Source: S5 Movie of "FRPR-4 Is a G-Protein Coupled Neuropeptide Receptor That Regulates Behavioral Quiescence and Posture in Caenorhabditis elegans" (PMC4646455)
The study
The authors test what the G-protein coupled receptor FRPR-4 does in worm behaviour, and how it relates to FLP-13 neuropeptides, using cell-culture assays, mutants and transgenic overexpression.

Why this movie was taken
It belongs to a set of posture recordings of different genotypes, including wild type (N2) and frpr-4 overexpression alone. Here a single first-day adult of strain NQ588 is on an unseeded agar plate (no bacterial food). It carries the flp-13(tm2427) null mutation and an integrated multi-copy frpr-4 transgene (qnIs195). Single panel, greyscale stereomicroscope video; the worm appears dark on a grey background. No fluorescent marker is shown. A text label seen in the first frame gives the genotype, "flp-13(-);frpr-4 Over-Expression". Played at 16 times real speed; no clock or scale bar is seen in the frames checked, and the exact duration is not stated. In the study, bend angle was measured between lines joining peaks of successive opposite body bends.

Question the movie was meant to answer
What are the body posture and the depth of the body bends of this genotype during crawling without food?

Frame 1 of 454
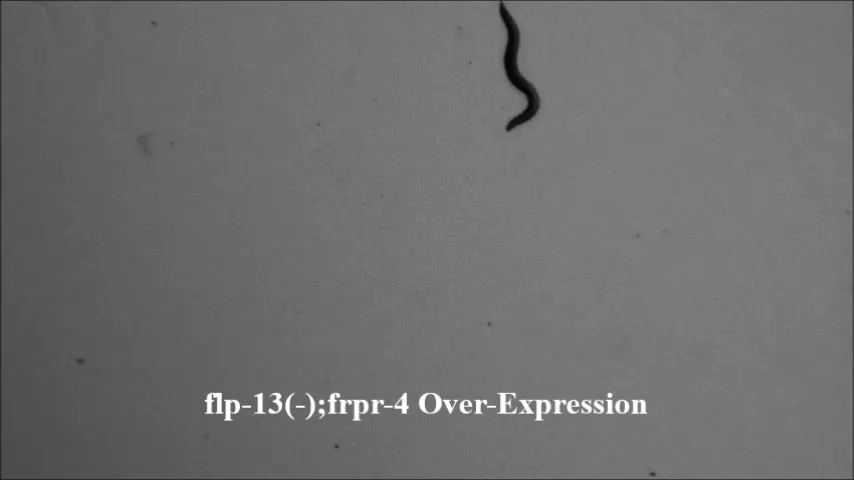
This adult worm crawls on its side, using four strips of body-wall muscle that bend it dorsally and ventrally. Cholinergic motor neurons contract muscle on one side while GABAergic neurons relax the opposite side, and stretch feedback passes each bend along the body. The wave pushes against the agar, and its amplitude reflects how strongly, and for how long, each side contracts before the other takes over.

Neuropeptides tune this circuit through G-protein coupled receptors such as FRPR-4. This animal carries extra frpr-4 copies but cannot make FLP-13 peptides, a candidate ligand. If excess receptor alters posture only through FLP-13, its bends should look close to wild type; if they are exaggerated, other ligands or ligand-independent signalling could be acting. With no food on the plate, bacterial cues should not slow the worm as a lawn would.

For now the worm holds a smooth sinusoid of alternating bends, so dorsal and ventral muscles are contracting in opposition along its length. The bend nearest the inner end is deeper than the shallow ones toward the finely tapered end, probably the tail, at the field's edge. The body is neither coiled nor folded, but one still posture cannot show crawling direction or typical bend depth.

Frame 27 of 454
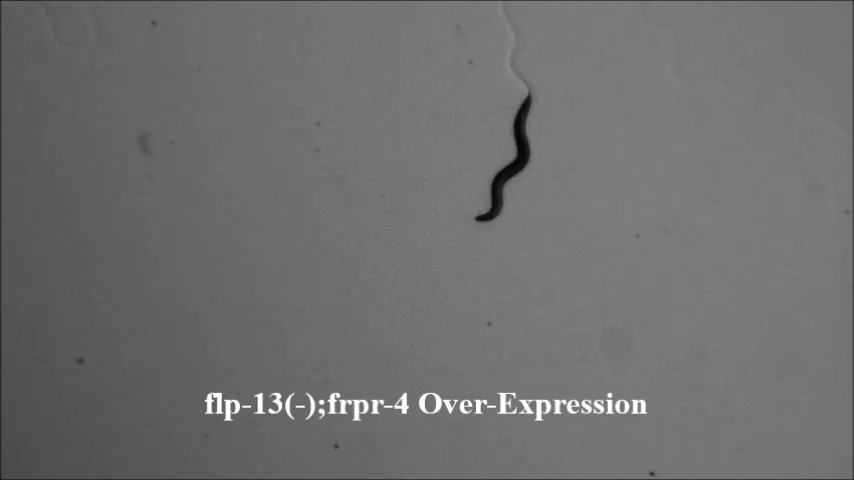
The worm is crawling steadily forward, so its motor circuit is generating bends at the head and passing them tailward, probably through B-type cholinergic motor neurons, which in wild type drive forward movement and sense the bend ahead of them. The blunter end leads and swings from side to side, confirming that the tapered trailing end is the tail. Each new bend stays nearly fixed on the agar while the body slides through it, and the tail leaves a single sinuous groove. The muscle wave is therefore turned into thrust with little slip.

The animal advances by roughly two-thirds of its length without a visible reversal or coil. Head and neck bends are briefly sharp, but those further back are moderate, as is common in crawling worms. So far, excess FRPR-4 without FLP-13 has not visibly disrupted wave propagation. Whether bend depth differs from wild type needs measured angles and the companion recordings.

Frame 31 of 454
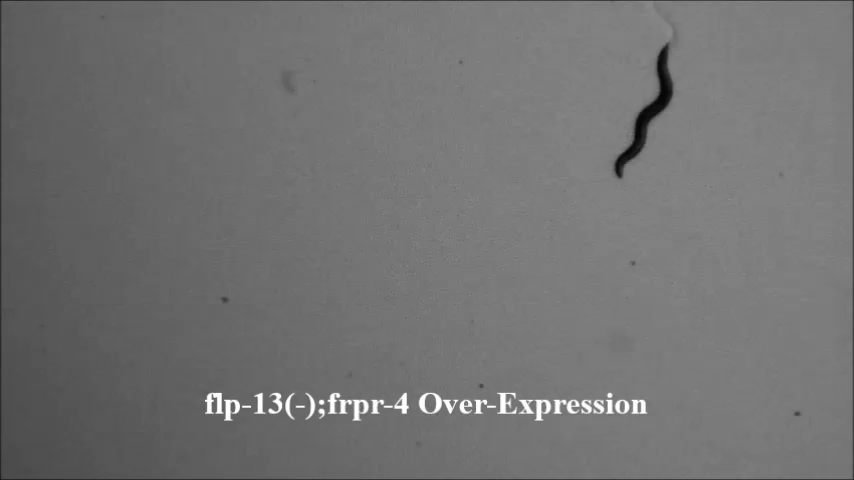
The worm continues forward, and its head circuit completes a switch from one bend to the next. The head first points sharply to one side, then its tip swings back and curves the other way, so head and neck muscle on the previously relaxed side is probably now contracting while the opposite side is released. The worm gains only about one-seventh of its length on the agar; most of its apparent displacement is the plate being moved, since the surface marks shift with it.

The earlier sharp bend stays at nearly the same place on the agar as the body slides through it, but opens into a gentler curve behind the head. This suggests that steep head flexion is transient and that the wave passed to the body is shallower. The tail follows its groove without reversal or coiling. The animal can therefore release a bend and alternate sides despite excess FRPR-4, although this single head swing cannot establish normal bend depth.

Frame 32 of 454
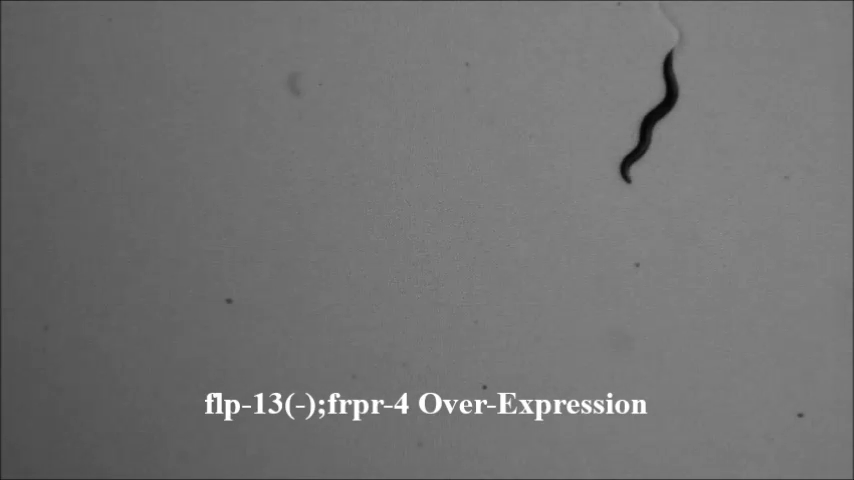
The worm is deepening the head bend it had just begun, continuing the same half-cycle of head swing rather than starting another. The tip curves further to the same side and now forms a small hook, so head and neck muscle on the inner side is probably still shortening while the opposite side lengthens. The crest of this bend stays almost fixed on the agar as the tip extends past it, which fits forward crawling with little slip.

Relative to the surface marks, the animal gains only a few per cent of its length, and its tail draws forward along the existing groove. Much of the apparent displacement is again the plate moving. The trunk bends keep nearly the same shape and remain moderate, so the visible change in curvature is largely confined to the head. A brief head hook can be part of ordinary steering or foraging, so it is not evidence that excess FRPR-4 exaggerates body bends without FLP-13.

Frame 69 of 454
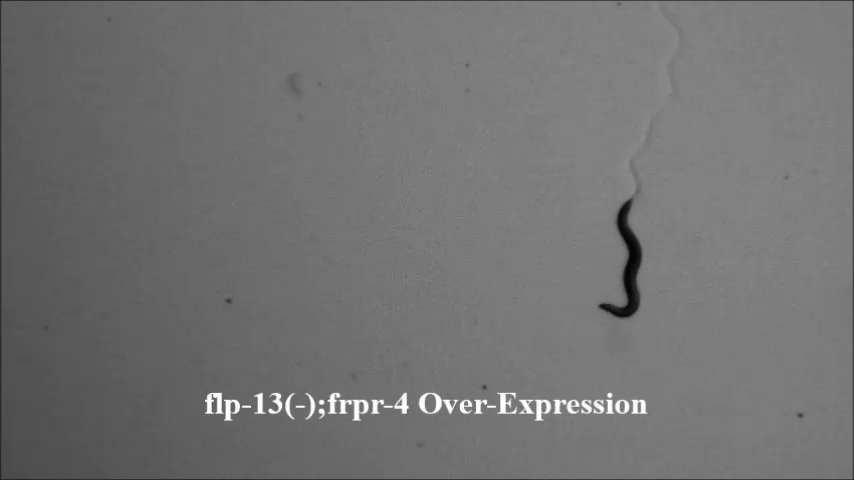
The worm's motor circuit sustains forward crawling, as repeated head swings to alternating sides seed bends that travel tailward. The animal advances about one body length at a fairly even pace, without visible reversal, and the plate now stays still, so this progress is its own. A bend made near the head midway through the interval keeps nearly the same place on the agar until it lies near the tail, showing that excess FRPR-4 without FLP-13 still permits efficient, low-slip propagation.

At the end, the head flexes sharply sideways, almost at a right angle to the trunk, while the tail continues forward in its groove. Head and neck muscle on the inner side is probably contracting strongly to steer into a new direction; a brief exploratory swing is also possible. The trunk bends remain moderate, so this deep flexion is local so far. Whether it opens out or passes backward will help distinguish steering from exaggerated body bending.

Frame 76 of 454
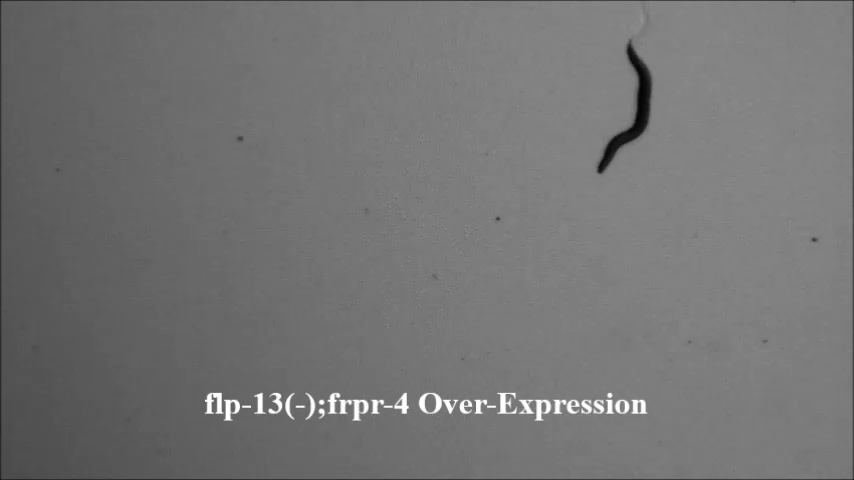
The worm's head circuit releases the sharp flexion and switches sides, so the flexion acts as a modest steering bend and does not develop into a deep body bend. The head tip first curls back the other way while the near-right-angle bend persists behind it, so neck muscle on the opposite side is probably now contracting. That counter-bend then straightens, leaving the head pointing obliquely to the trunk.

The original bend stays nearly fixed on the agar as the front of the body slides past, so it comes to lie further back and opens to a clearly obtuse angle. This answers the earlier question: the flexion does pass tailward, but much reduced. The mid-trunk also flattens as its small bends smooth into one long, gentle curve. The worm gains only about one-eighth to one-quarter of its length, since most of the apparent shift is again plate movement. Here, excess FRPR-4 without FLP-13 does not lock the muscles in deep flexion.

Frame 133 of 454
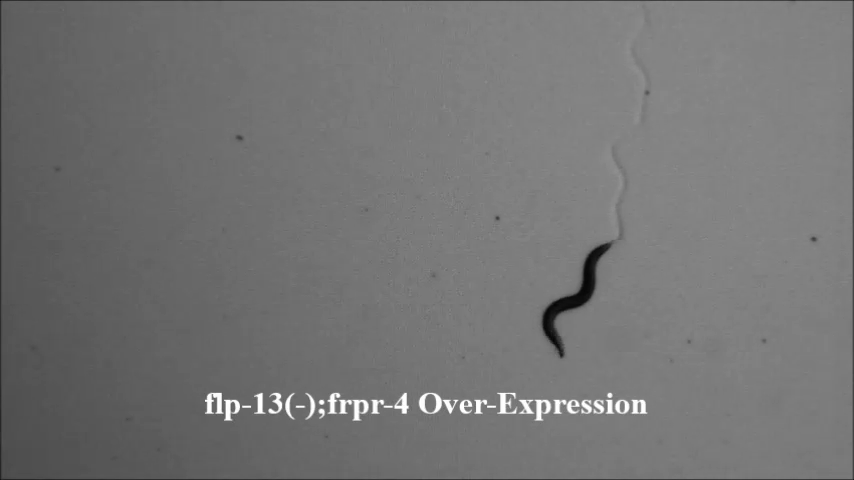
The worm's locomotor circuit sustains forward crawling while steering gradually to one side. The animal covers about one and a half body lengths along its path on a stationary plate, without visible reversal, coiling or pausing. The head swings from side to side through about three full cycles. The last two swings toward one side become deep hooks, each close to a right angle, with a shallower swing to the opposite side between them. The path then veers toward the hooks, so neck muscle on that side is probably contracting more strongly or longer during those half-cycles.

The first hook opens into a clearly obtuse bend and stays at almost the same place on the agar until the tail reaches it, repeating the earlier attenuation. The second also passes behind the head, which now curves the other way, leaving a fairly deep neck bend. Further back, the bends remain moderate and the groove undulates shallowly. Excess FRPR-4 without FLP-13 therefore still allows sides to alternate and deep head flexion to relax, but only measured angles can show whether trunk bends match wild type.

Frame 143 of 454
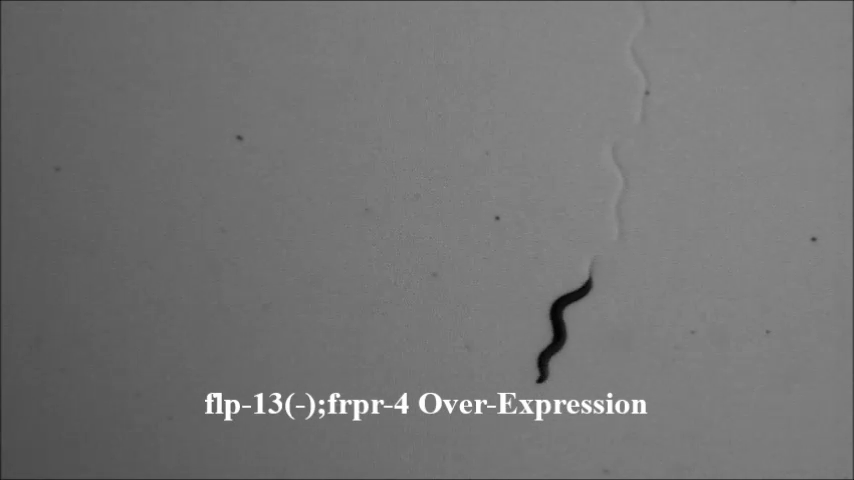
The worm's head circuit completes another change of sides while forward crawling continues. The head first curls to the opposite side and extends obliquely, then its tip bends back, so neck muscle on the two sides is probably still contracting in alternation. The animal gains about one-third of its length along its groove, and the tail keeps moving forward at an undiminished pace.

The fairly deep neck bend from the previous note stays nearly fixed on the agar while the body slides through it. It now lies in the trunk and has opened, so once again a steep anterior bend weakens as it passes tailward. The worm looks shorter in the last frame only because the plate is being moved while that image is recorded, which squeezes it along one axis; this is not muscle shortening or backing up, and that posture should not be used to judge bend depth. Excess FRPR-4 without FLP-13 still shows ordinary side switching and propagation here.

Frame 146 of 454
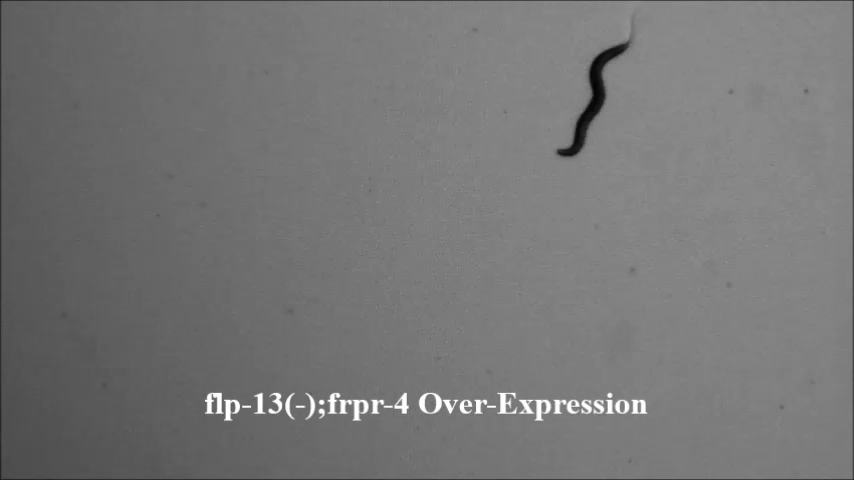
The worm's motor circuit keeps forward crawling going while the plate is moved, so handling does not trigger a reversal here. With the plate's displacement discounted, the body slides forward through its own bends by roughly one-tenth of its length, at about the same pace as before, and the tail keeps drawing along its groove. B-type motor neurons are therefore probably still driving the forward wave without a break.

The head circuit starts another half-cycle. The tip curls progressively to one side, ending as a hook at nearly a right angle to the neck, probably through contraction of inner-side muscle. The trunk bends remain moderate and almost fixed on the agar, with the stretch just behind the neck rather straight. Deep flexion is again confined to the head, as in the earlier hooks, so nothing here points to an effect of excess FRPR-4 on body bends without FLP-13.

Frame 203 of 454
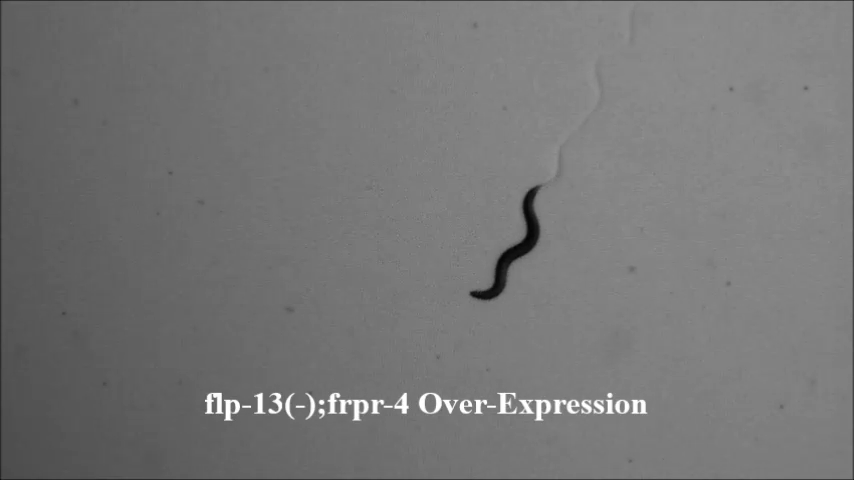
The worm's motor circuit sustains uninterrupted forward crawling with regular alternation. The head swings to the opposite side and back about three times while the animal advances about 1.3 body lengths along its path on a stationary plate, ending hooked to the same side as at the start. Dorsal and ventral head and neck muscles are therefore probably taking turns at a steady rhythm, with the swings balancing to hold a nearly straight overall course.

The first hook is not passed back: as the head curls the other way, it opens into a long, nearly straight stretch that travels through the trunk to the tail. Later bends keep more of their depth and stay almost fixed on the agar, so the worm ends with a more evenly spaced wave along its whole body. Attenuation behind the head is thus variable, perhaps because that first hook was a small exploratory or steering movement rather than a full body bend. Without FLP-13, excess FRPR-4 still produces no visible coiling or locked deep bend, though small differences in depth need measured angles.

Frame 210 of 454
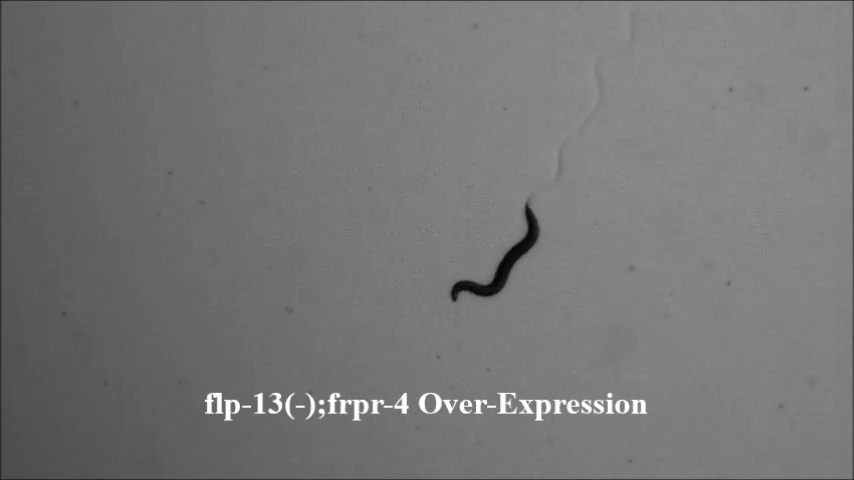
The worm's head circuit finishes one half-cycle and begins the next. The head first curls further to the side it was already hooked toward, then the tip extends forward and swings over to form a hook on the opposite side. Neck muscle on the first side is therefore probably being held contracted while control of the tip passes to the opposing head muscles. The tip leads and the neck follows, as expected when bends start at the head.

The first bend now sits behind the head, nearly fixed on the agar and still fairly deep, while the tail advances by roughly one-eighth of body length on a stationary plate. The bends just behind it flatten into a long, nearly straight mid-trunk, so the even wave of the last note was brief. Bend depth thus varies along the body and from cycle to cycle, but with excess FRPR-4 and no FLP-13 the head still switches sides promptly.

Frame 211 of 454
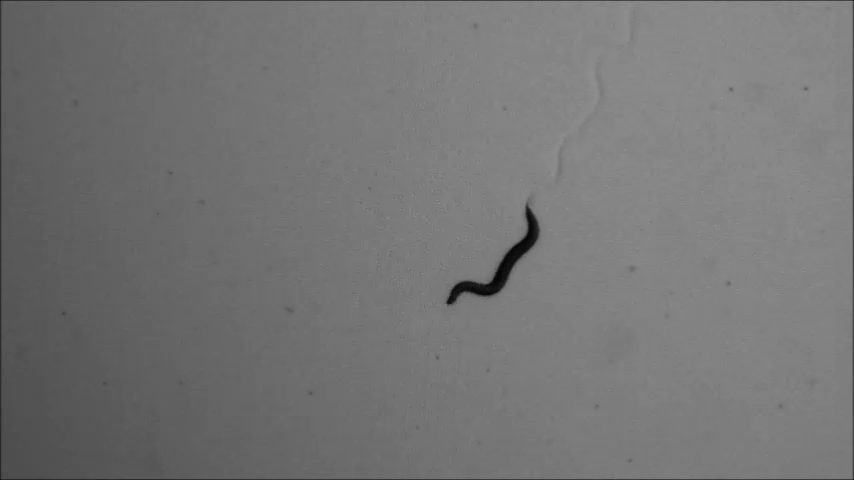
The worm's head circuit is already releasing the newly formed hook while forward crawling continues. The head tip swings outward and forward, so what was close to a right angle opens into an obtuse bend. Inner-side head muscle is probably relaxing as the opposing muscle begins to shorten, though the tip has not yet curved to the other side. A small exploratory head movement superimposed on the slower body wave would look much the same over so short a step.

The tail draws forward by only a few per cent of body length, and the neck bend and long, nearly straight mid-trunk hardly change shape or place on the agar. The change in curvature is therefore local to the head, and the deep hook was brief. This again fits rapid release of head flexion despite excess FRPR-4 without FLP-13, but adds little about the depth of the trunk bends.

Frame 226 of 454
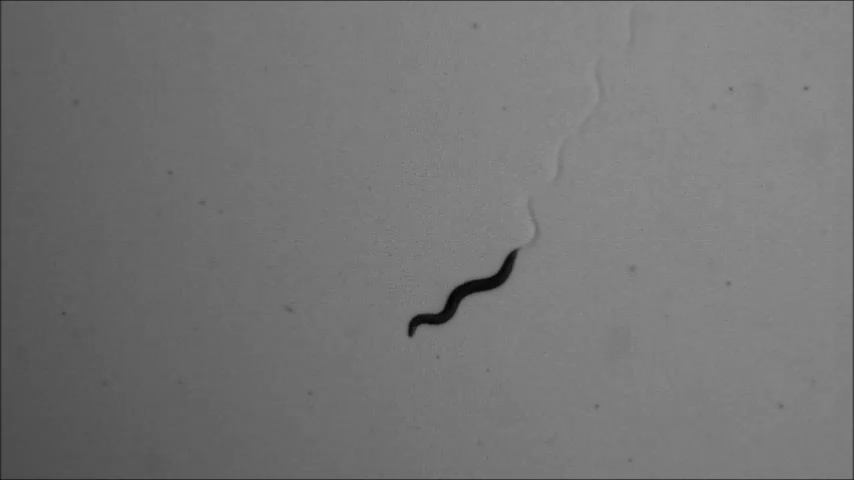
The worm's motor circuit continues forward crawling and completes about one full head cycle while advancing roughly one-third of body length on a stationary plate. The head first curls back to the side of its recent hook and extends that way, making a bend of about a right angle. The opening described in the last note was therefore probably a small exploratory head movement, not the end of that half-cycle. The head then swings to the opposite side, holds there while extending only slowly, and finally hooks back, so opposing head and neck muscles are probably still taking turns.

Successive bends stay almost fixed on the agar as the body slides through them, and the long straight mid-trunk section passes to the tail. The near-right-angle bend now lies in the trunk and has opened, leaving a wave of moderate bends. Deep flexion again weakens behind the head, so excess FRPR-4 without FLP-13 shows no sustained deep body bending here.

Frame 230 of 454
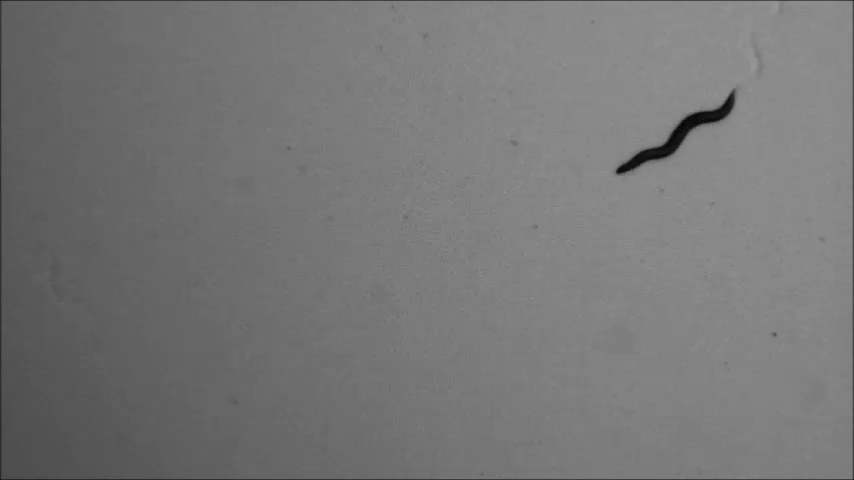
The worm's head circuit releases the newly formed hook almost at once, while the body wave continues slowly forward. The head first opens the hook by extending obliquely. The tip then curves briefly to the opposite side before straightening nearly in line with the neck. Head muscle on the hook's inner side has therefore probably relaxed, with opposing muscle shortening only briefly. A small exploratory movement on top of the slower body rhythm seems likelier than a full half-cycle, since the neck shows no matching deep counter-bend.

Measured against the surface marks, the tail advances by only about 5–10% of body length along its groove; most of the apparent shift is plate movement. The former hook leaves only a shallow bend in the neck, while the mid-trunk bends barely change. Deep flexion again stays local and transient despite excess FRPR-4 without FLP-13. This straighter front reflects one phase of head movement and cannot stand for typical trunk-bend depth.

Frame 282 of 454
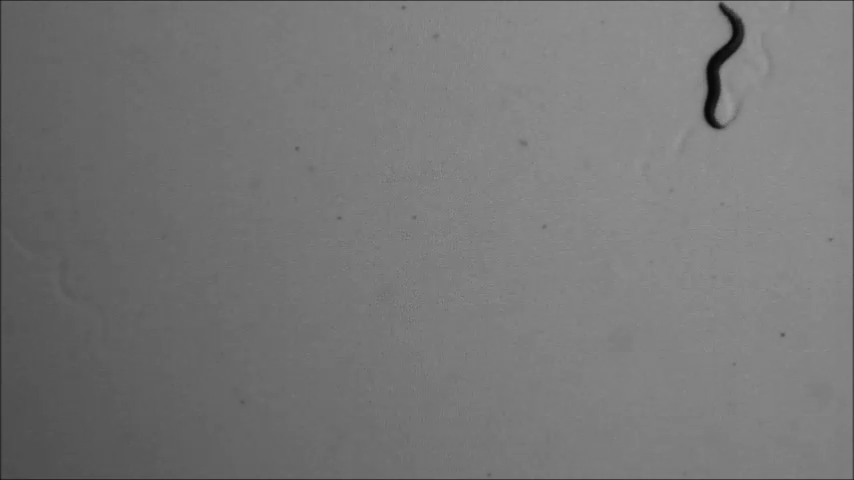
The worm's motor circuit interrupts forward crawling with a reversal and then an omega turn, the first clear case of either here. The head curls to one side and forward progress dies away, then the animal backs up by about three-quarters of a body length on a stationary plate, leaving the head's abandoned track ahead of it. Backward-driving A-type motor neurons have probably taken over from B-type neurons. The head then curls until it meets the trunk and closes a loop, slides along the body and leads away nearly opposite to its former heading. The tail leaves last, around the same loop.

Such turns are mostly ventral in wild type and are common in worms searching without food (PMC5030097), so this coil is probably steering by sustained one-sided contraction. It could still be influenced by excess FRPR-4, but it unwinds fully and moderate trunk bends return. Omega bends should be kept separate from crawling bend angles.

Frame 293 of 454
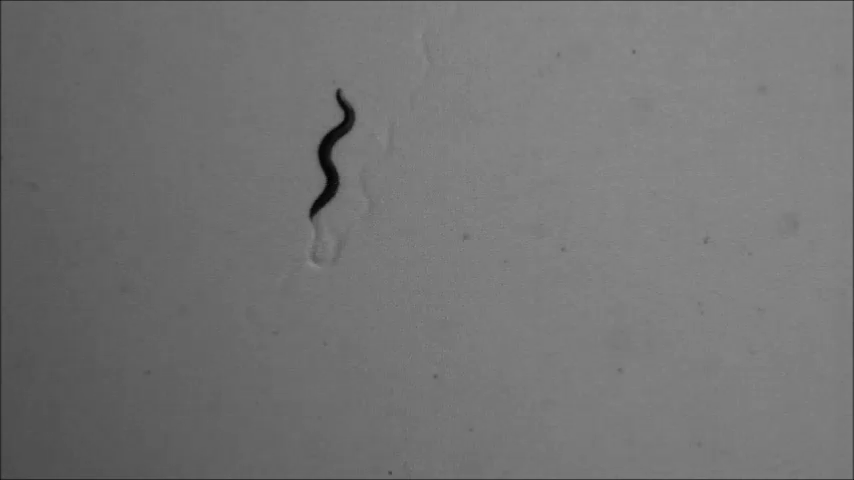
The worm's motor circuit has returned to forward crawling after the omega turn, with the tail now pulled clear of the loop and following the rest of the body. Measured against the looped groove, the animal advances by about one-third of its length; the large apparent jump is plate movement. Its new path runs roughly alongside its old track in nearly the opposite direction, so the turn worked as a reorientation. The one-sided contraction has therefore probably ended along the whole body, with B-type motor neurons again driving the forward wave.

Most of the worm is out of view midway through, so its head swings there are unknown. Once back, the head extends obliquely, curls to the opposite side, then reaches forward again, fitting renewed alternation of head and neck muscle. The trunk carries fairly even, moderate bends rather than a residual coil. Excess FRPR-4 without FLP-13 thus does not prevent recovery from deep flexion, and this resumed crawling is better suited than the turn for measuring bend angles.

